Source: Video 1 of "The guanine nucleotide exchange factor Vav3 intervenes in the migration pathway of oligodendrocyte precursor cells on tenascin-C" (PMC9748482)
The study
The authors grow oligospheres, free-floating clusters of oligodendrocyte precursor cells (OPCs), from the cortex of embryonic mice with or without the guanine nucleotide exchange factor Vav3. They plate whole spheres on different extracellular matrix coatings and use time-lapse video microscopy and cell tracking to test whether Vav3 and Rho GTPase signalling affect cell migration.

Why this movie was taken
It is an example of the migration assay and its manual tracking, here with Vav3+/+ (wild-type) spheres on the glycoprotein tenascin-C (TnC, 40 µg/ml over poly-L-ornithine). Single panel, greyscale; no fluorescent marker is described. The large dark granular bodies are the plated spheres. Coloured lines are paths of individual cells drawn with the ImageJ Manual Tracking plugin; each colour marks one tracked cell and reports no molecule. One image every 8 min for 24 h at one fixed position (181 frames). No clock or scale bar is seen in the frames supplied.

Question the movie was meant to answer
How do individual wild-type cells behave around a sphere plated on TnC over 24 h, and what paths and speeds do they show?

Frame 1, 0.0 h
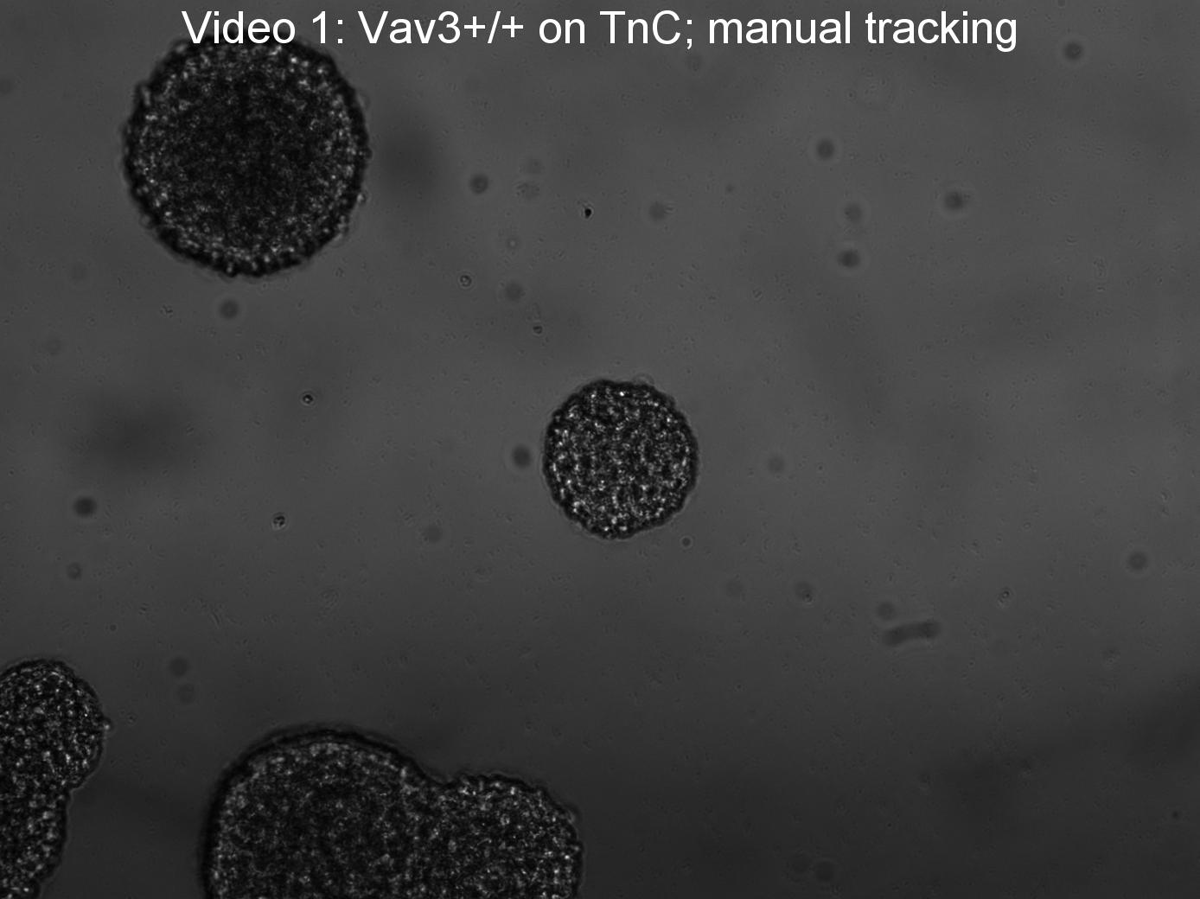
Each dark body is an oligosphere, a cluster of hundreds or more oligodendrocyte precursor cells (OPCs) held together by cell–cell contacts. In the brain, OPCs disperse from germinal zones before maturing into myelinating cells. Plating a sphere recreates that choice: a cell at the rim can stay bound to its neighbours or grip the substrate and crawl away. Crawling needs integrin-type adhesion coupled to actin protrusion in front and myosin contraction behind, both coordinated by Rho GTPases. Vav3 loads these GTPases with GTP, and the cells here have it. Their substrate, tenascin-C, is a matrix glycoprotein that in other work inhibits OPC migration and maturation [PMC8965512], so the assay tests how readily cells leave, and how fast and straight they go.

At the start, cohesion dominates. Every sphere keeps a compact, rounded outline with rounded cells bulging at its rim, and no cell extends a clear process onto the coating. The largest intact sphere transmits least light at its centre, where the cell mass is thickest. Two bodies are bilobed, probably spheres that have fused. The few small particles between spheres could be single cells or debris, but none is spread or carries a process, so later crawling cells probably came from the spheres.

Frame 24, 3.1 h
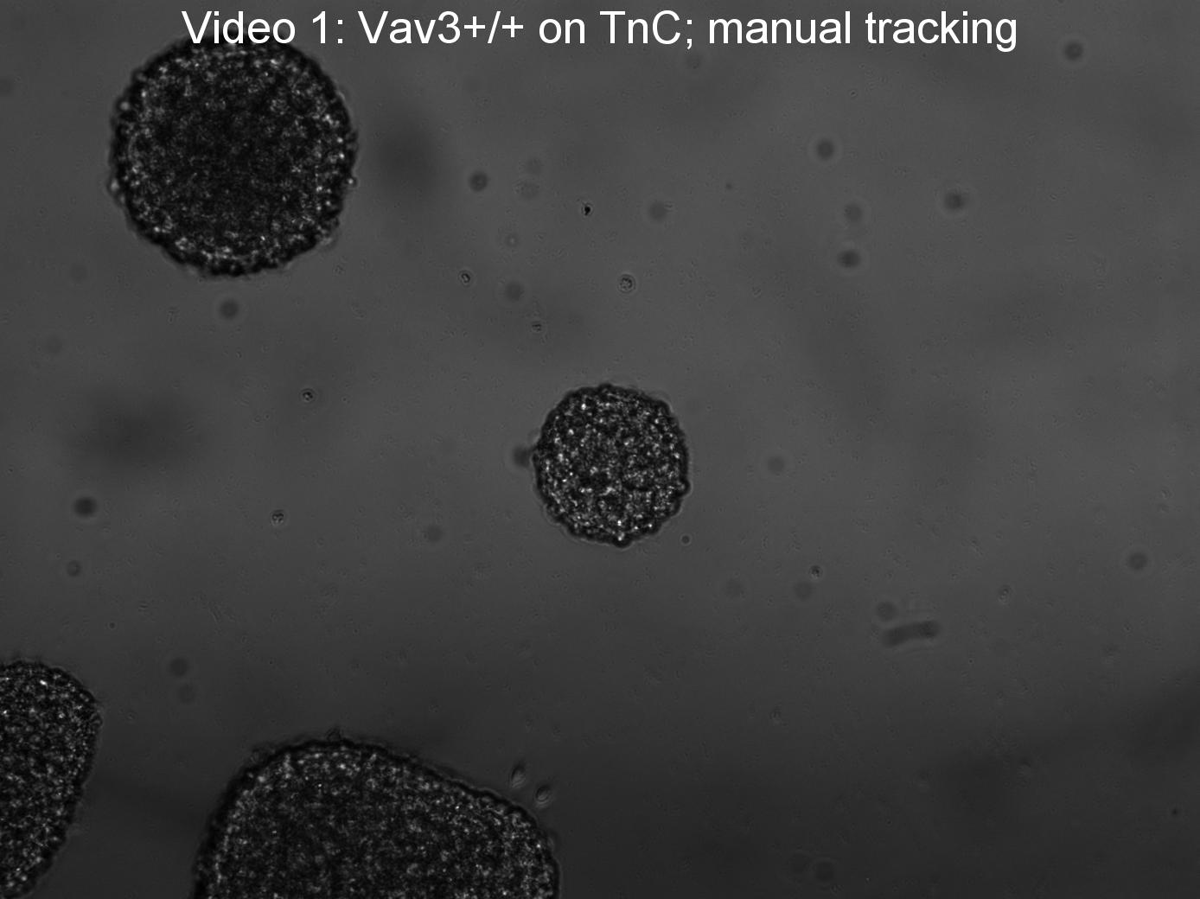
Cohesion still outweighs dispersal: the spheres are remodelling more than they are releasing cells. Both bilobed bodies are finishing fusion. The left one largely loses its notch within 1 to 1.5 h, while the cleft in the larger one shallows steadily and is nearly gone by 3 h, supporting the earlier guess that these are merged spheres. OPCs probably rearrange and exchange neighbours as adhesion and cortical actomyosin tension minimise exposed surface, so the aggregate rounds like a viscous drop. The intact spheres also shift slightly relative to particles stuck on the coating, suggesting weak anchorage.

The first migrants leave the large fused sphere from about 2 h. Two rim cells bulge outward at 1.7–1.9 h, one on its shoulder and one on its flank, and stand clear of it as oval cells by about 2.3 h; a third follows at the shoulder by 2.5 h, when the flank cell still shows a thin thread toward the rim. Fusion and escape thus run side by side, so cells can let go while the aggregate is still rearranging. Another rounded particle travels toward the small sphere without a visible process, so it may be floating rather than crawling. Rim cells on the largest intact sphere bulge more loosely but stay attached.

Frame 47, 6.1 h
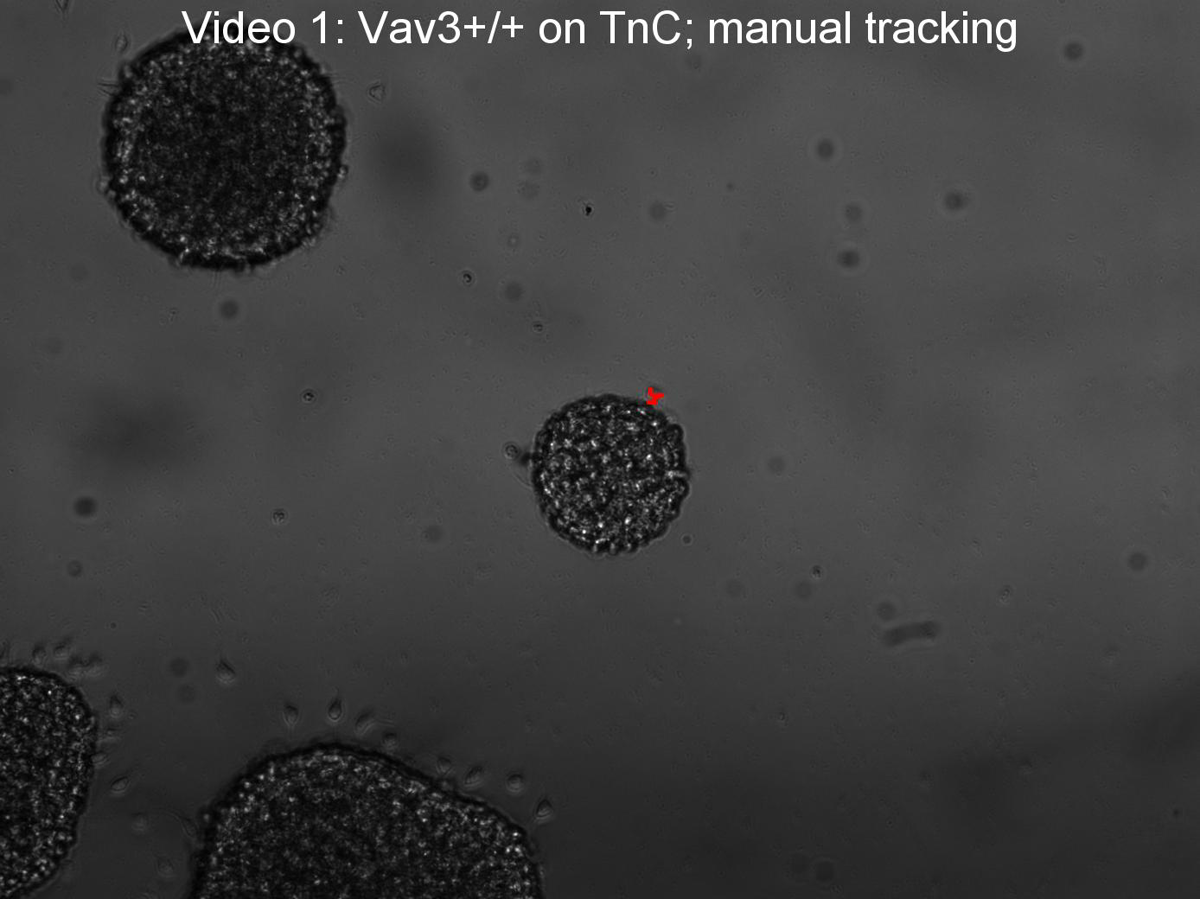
Dispersal has now begun in earnest, though unevenly. From about 3.5 h OPCs appear singly outside both fused spheres, and by 6.1 h a loose fringe of separate, teardrop-shaped cells surrounds them, many tapering radially. That polarised shape fits Rac- and Cdc42-driven protrusion at the front with a contracting rear, although no Rho GTPase is imaged here. The delay probably reflects the time needed to build substrate adhesions and loosen cell–cell contacts. The spheres stay compact while shedding cells, so the OPCs leave singly rather than spreading as a sheet.

The largest intact sphere has only a few cells just off its rim. On the small sphere, the first track, begun near 4.0 h, doubles back with little net advance, as if this cell is still testing the substrate; part of the zigzag may be movement of the sphere itself.

The rounded particle reaches the small sphere's rim in irregular hops, some more than twice its own diameter in 8 min, and then moves along it. It stays perfectly round and extends no process, unlike the crawling OPCs, so a loosely settled cell or fragment being carried is at least as likely as a motile cell.

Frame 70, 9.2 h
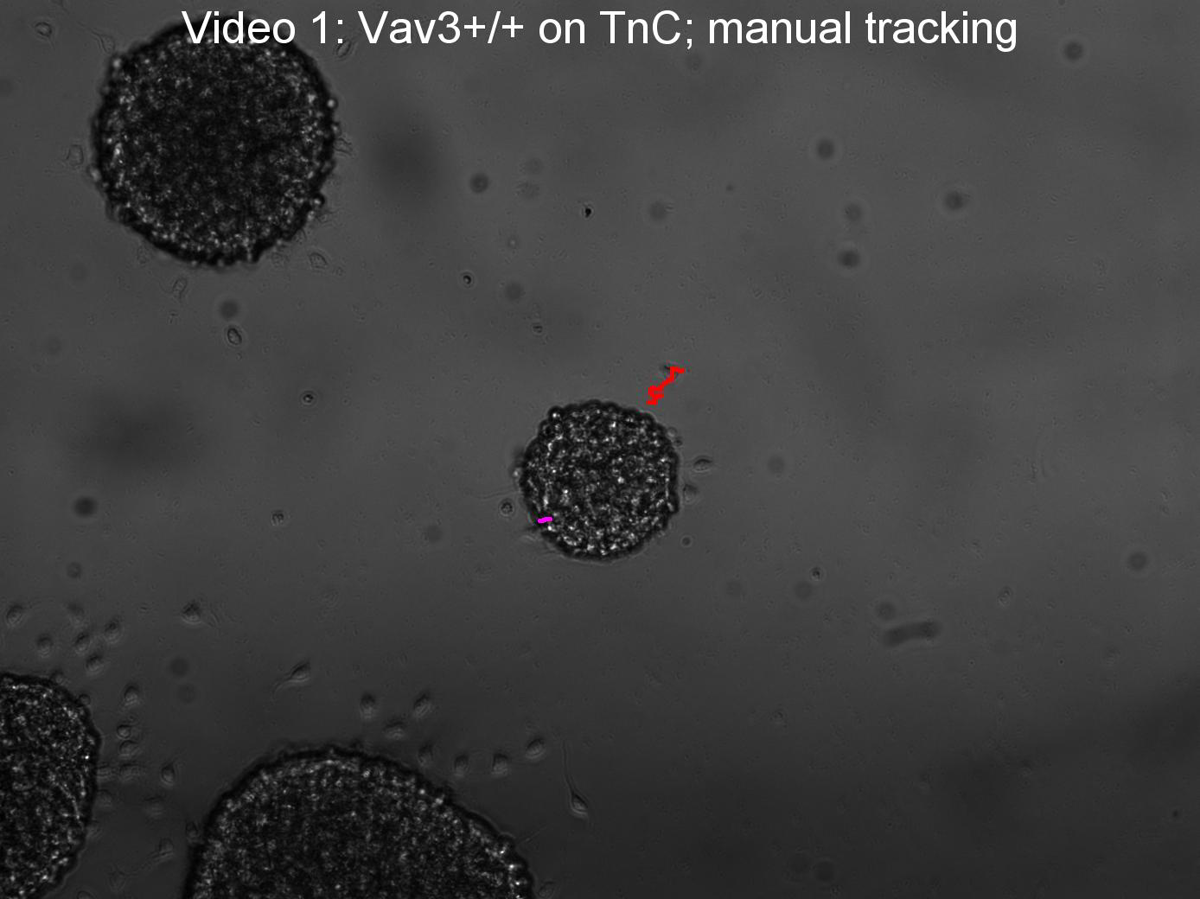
Dispersal has spread to every sphere, and OPCs that left earlier are moving away from their parent clusters. Around the two fused spheres, the fringe has become a scattered halo of mostly separate cells. Wider spacing, despite still-compact rims, supports single-cell escape. Contact repulsion between neighbours or a cue released by the sphere could both drive outward movement; the movie cannot separate them. The largest intact sphere, slow until now, has several cells beyond its rim.

On the small sphere, rim cells send out thin processes before they leave. Fine filaments project from the flank facing away from the other spheres at about 7.3–7.6 h, and one or two OPCs stand clear of that flank by about 8 h. Similar filaments project from the opposite rim near 9 h, where the second track starts. Adhesion therefore seems to be probed by a process first, with the cell body following.

The first tracked OPC shows stop-and-go migration. It dithers by the small sphere until about 7.5 h, steps outward, then slows and turns. Its advance exceeds the sphere's own shift, so this is real crawling, probably once a dominant Rac-driven protrusion outcompetes rivals. The rounded particle comes to rest beside the rim from about 7.5 h. Near the large fused sphere, one OPC extends a long thin process, which may be exploratory or a stretched tail.

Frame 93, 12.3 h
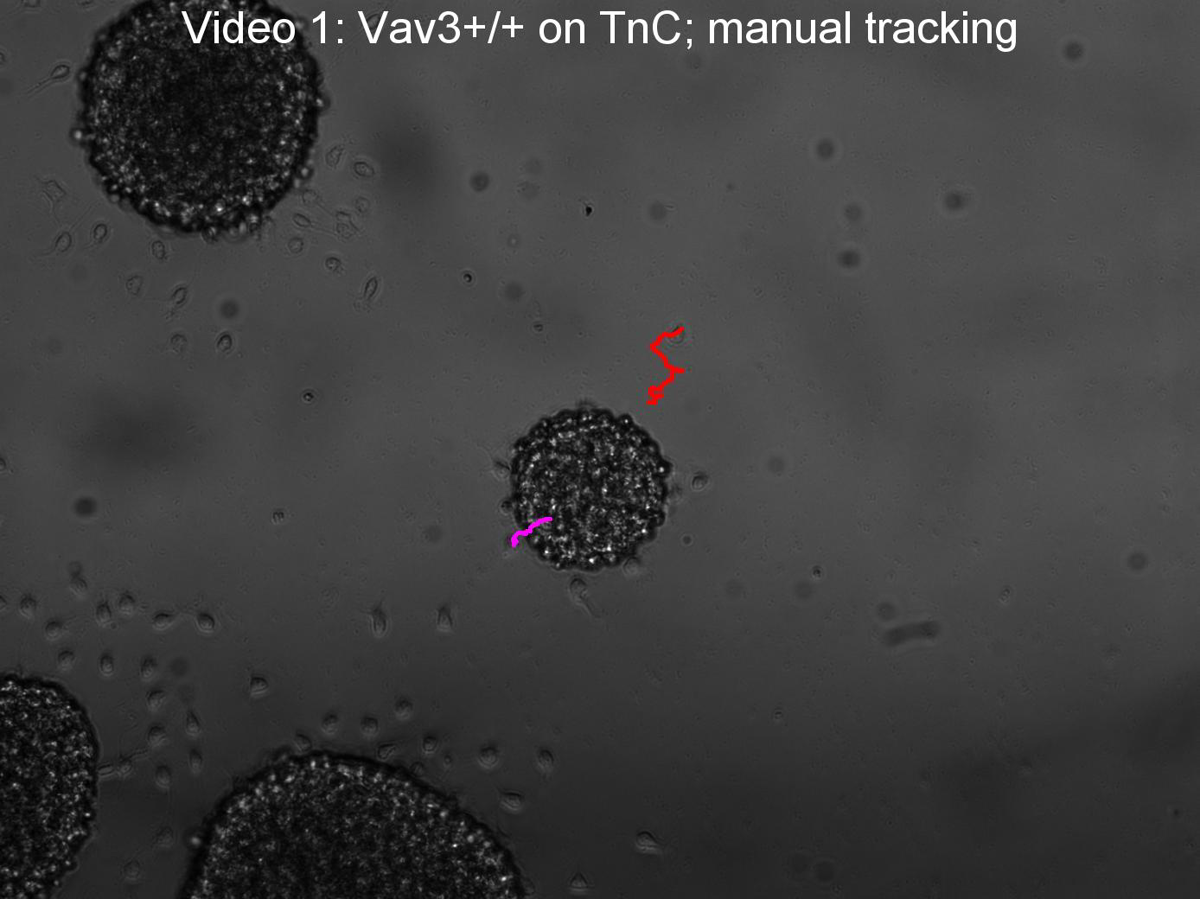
The largest intact sphere has moved from releasing a handful of cells to releasing many. From about 10 h OPCs accumulate beyond its rim, and by 12.3 h separate oval and tapered cells form a halo like those around the fused spheres, so its slow start was a delay, not an inability to migrate. The sphere itself moves about a cell length or more the other way from its lower fringe, while nearby particles stay fixed. Stage drift therefore cannot explain this; unequal pulling by adherent cells is one possibility.

Dispersing cells also divide. Beside the largest intact sphere, one OPC withdraws its processes, rounds up by about 10.5 h and splits into two at about 10.9 h, and the daughters spread again. The halo therefore grows by proliferation as well as escape.

The first tracked OPC keeps crawling but reverses its sideways heading near 11 h, then pauses from about 12 h, as if new protrusions repeatedly replace the leading one. The second hugs its rim and advances slowly, partly because its sphere shifts the same way. Another OPC there extends a process outward.

Near the large fused sphere, the long-process cell has apparently moved away from its thin extension, now gone, favouring a retracted tail.

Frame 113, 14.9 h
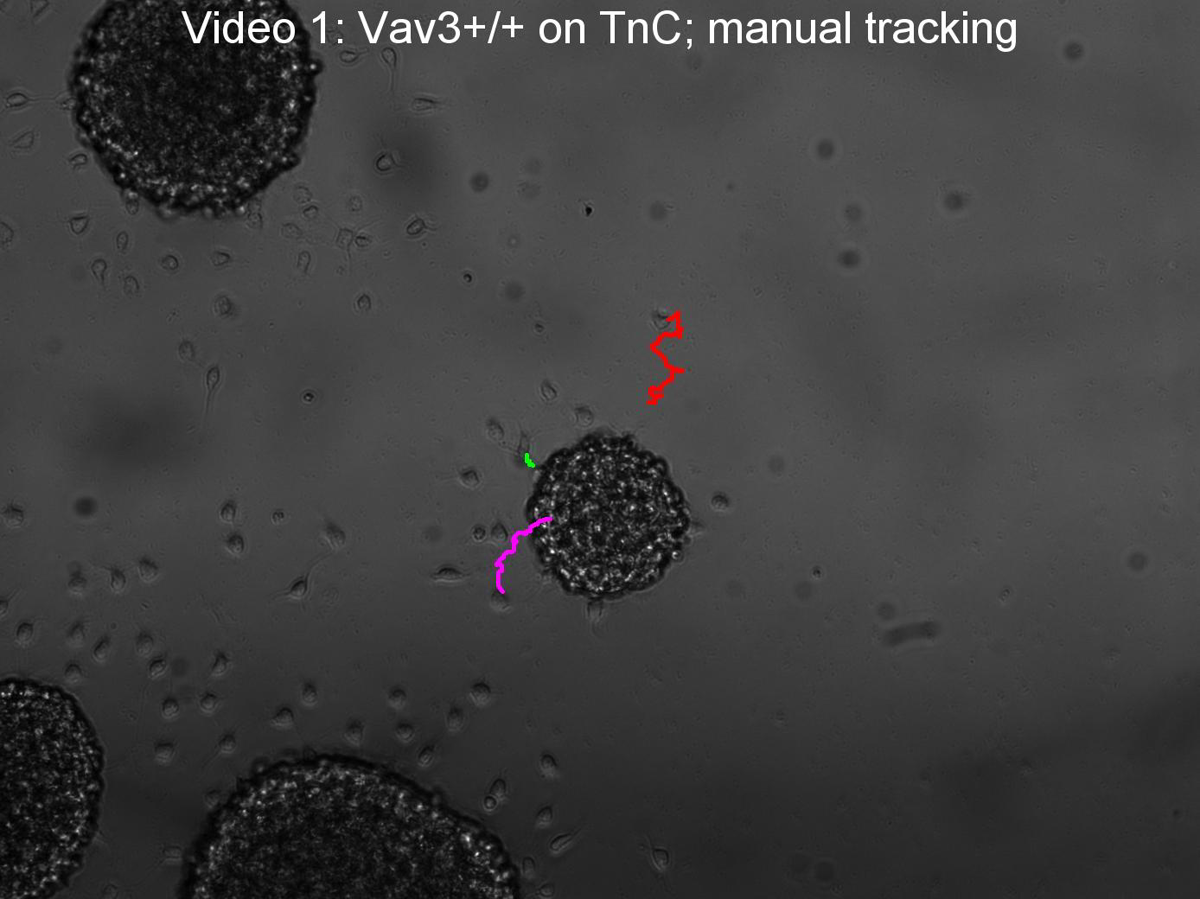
The small sphere, which had released few cells, now sheds OPCs in earnest, mostly from one flank. From about 13 h, several leave the side facing the other spheres, and by 14.9 h separate oval and tapered cells surround that half. The opposite rim has few. The sphere, which had crept toward this flank until about 12 h, now slides away from it by about 1.5 cell lengths while isolated particles stay fixed; the largest intact sphere also still moves away from its fringe. One reading is that cells still joined to the sphere held it toward the flank and that it slipped back as they let go. Traction from cells hidden beneath, or cells pushing off, are alternatives; none is imaged here.

The second tracked OPC has now detached: it crawls away as its sphere moves the other way, pauses around 14 h, then turns. The first resumes after its long pause, advances briefly and turns sideways. A third track, begun near 13.3 h, barely leaves the rim. Polarity in these first cells thus appears short-lived.

OPCs, probably from the fused spheres, approach the small sphere, so the halos begin to mix; origin alone will no longer identify a cell.

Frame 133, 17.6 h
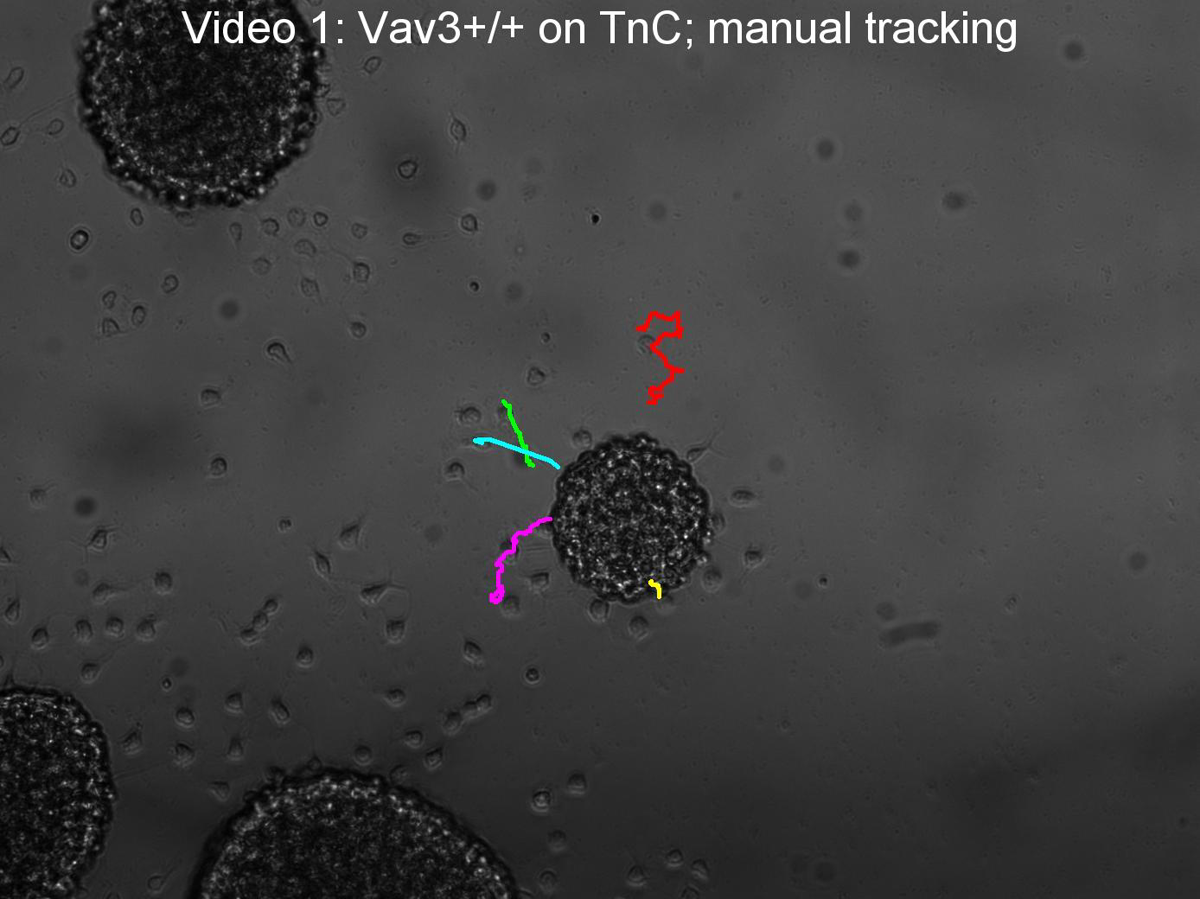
The small sphere now releases OPCs around most of its rim. Several separate cells, some tapered, lie off the previously sparse far side, so its one-sided shedding was largely a difference in timing. The stage jolts slightly at 17.6 h; allowing for that, the small and largest intact spheres end a little farther from their earlier fringes.

The clearest exit is saltatory. A long thin process reaches out from the rim by about 15.6 h and stays in place for an hour. At about 16.8 h the cell body appears as a spindle partway along it, and by about 17.1 h it has reached the far end, beside another OPC: roughly three body lengths in under half an hour, with the fastest step near two body lengths in 8 min. All neighbouring cells are still there, so this newly tracked cell really moved. In other cultures OPCs likewise alternate rest with fast propulsion of the cell body [PMC3648797]. The process probably anchors first; actomyosin may then drive the body along it.

The third tracked OPC runs almost straight outward, fastest between about 15.9 and 17.2 h, its body also following a thin leading process, so polarity can persist for an hour or more. The second stalls and loops, while the first creeps sideways and starts to turn back. A new track at the lower rim barely advances.

Near the large fused sphere, two OPCs round up and become pairs between about 17.0 and 17.6 h, so dispersed cells are dividing.

